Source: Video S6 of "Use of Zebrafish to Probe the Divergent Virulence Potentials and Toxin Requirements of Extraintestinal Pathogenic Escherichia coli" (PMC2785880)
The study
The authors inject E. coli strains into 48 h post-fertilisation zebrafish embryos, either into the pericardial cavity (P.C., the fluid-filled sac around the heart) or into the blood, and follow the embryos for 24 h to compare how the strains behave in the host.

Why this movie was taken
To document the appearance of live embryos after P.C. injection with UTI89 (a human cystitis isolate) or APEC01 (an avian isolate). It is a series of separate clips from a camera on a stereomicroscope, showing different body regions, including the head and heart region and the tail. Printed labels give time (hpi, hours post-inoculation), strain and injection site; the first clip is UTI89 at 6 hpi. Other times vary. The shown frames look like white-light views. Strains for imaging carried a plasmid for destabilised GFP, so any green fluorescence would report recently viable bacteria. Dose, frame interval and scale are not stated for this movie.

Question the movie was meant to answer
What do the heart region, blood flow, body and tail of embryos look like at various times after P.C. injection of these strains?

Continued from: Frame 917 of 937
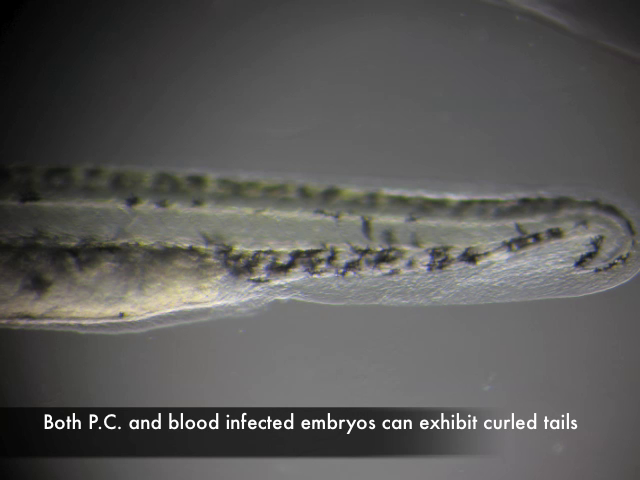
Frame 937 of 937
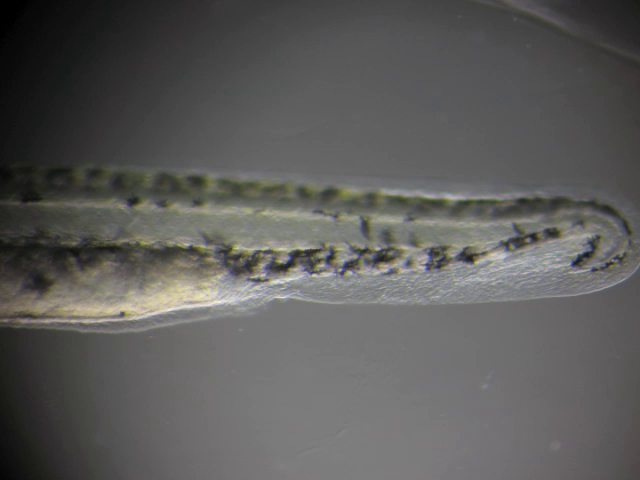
The tail keeps its hairpin to the end of the movie only because the same still picture continues; the label fades while the view goes on widening. No twitch, relaxation or circulation could have been recorded, so whether the bend is fixed, a spasm or a posture under anaesthesia stays open.

The notch behind the yolk extension is probably the vent, which puts the hook well back in the post-anal tail and leaves the axis beside the yolk extension straight. I called the oblique lines in the fin fold supporting fibres, but their coarse texture could also be wrinkling where skin is compressed inside the curve.

Poor circulation remains a possible cause rather than a shown one: a still cannot show flow, and the ventral vessels lie among dark melanophores. Without the strain, the time or an uninfected sibling, the curl is best read as a nonspecific sign of illness.

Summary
A zebrafish embryo two to three days old pumps venous blood from the yolk through atrium and ventricle, and the pericardial sac gives the heart room to beat. The opening title presents these clips as outcomes of infection other than death, and all three hearts shown are beating. Separate clips show different embryos, so none documents progression.

At 6 hpi, the UTI89 embryo's heart was a narrow tube beating evenly every 15 frames or so, with patches of red cells around it that did not pulse (frames 137–331). At 12–24 hpi, the APEC01 embryo had a bowed sac, a small heart beating every 18 frames or so, and a layer of red cells along the front of the yolk (363–557). An embryo labelled with edema, strain and time unstated, had a small pale heart with a similar beat, a fixed wedge of red cells and a clear band around the yolk (591–783). Finally, one embryo's tail tip held a ventral hairpin bend, shown as a still picture (817–937). Eyes and head kept their form in all three head clips.

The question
The movie answers most of this. The sacs bulge, the hearts are small and misshapen, and apparent fluid surrounds one heart and perhaps its yolk. Rhythm persists in all three, with about twelve beats recorded for UTI89 and about ten each for the APEC01 and edema embryos before the fades. The study's uninfected 48 h embryo beats about every 15 frames, so UTI89 matches it and the other two are somewhat slower, if the movies play at the same speed. Their stroke differs far more: the moving area is about a third (UTI89), a fifth (APEC01) and a quarter (edema) of the uninfected one.

Blood flow looks poor. In the uninfected embryo blood visibly swaps between two broad chambers at every beat. A trace of this remains in the UTI89 tube; none is detectable in the APEC01 or edema hearts, and the main pools of red cells stay fixed. Flow in fine vessels cannot be judged. Strains cannot be compared, because times differ or are unstated and each condition has one embryo. The tail clip shows shape only, and its label covers both injection routes.

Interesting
First, rhythm survives while pumping fails. Regular beating in small, poorly filled hearts suggests the pacemaker is spared and that muscle shrinkage, lack of returning blood or fluid pressure limits the stroke. The beating is certain; the cause is not. High-speed imaging of chamber volumes before and after draining the sac would test pressure, and heart-muscle reporters would show damage.

Second, red cells lay outside the moving heart in all three head clips: around the tube with UTI89, against the yolk in the others. They could be leaked blood or blood stranded in inflow vessels or a silent chamber; neither is excluded. Labelled red cells and endothelium, with a blood tracer, would separate these. The beaded sac wall with UTI89 is weaker evidence, since an uninfected embryo shows finer beading there too.

Third, only the tail tip curled, with its axis and pigment continuous around the bend. A local growth or tissue defect seems likelier than whole-body contraction, but confidence is low and a still cannot exclude a spasm. Live video with muscle relaxants, notochord and vessel reporters, and time-lapse from before infection could distinguish spasm, structural damage and poor perfusion.

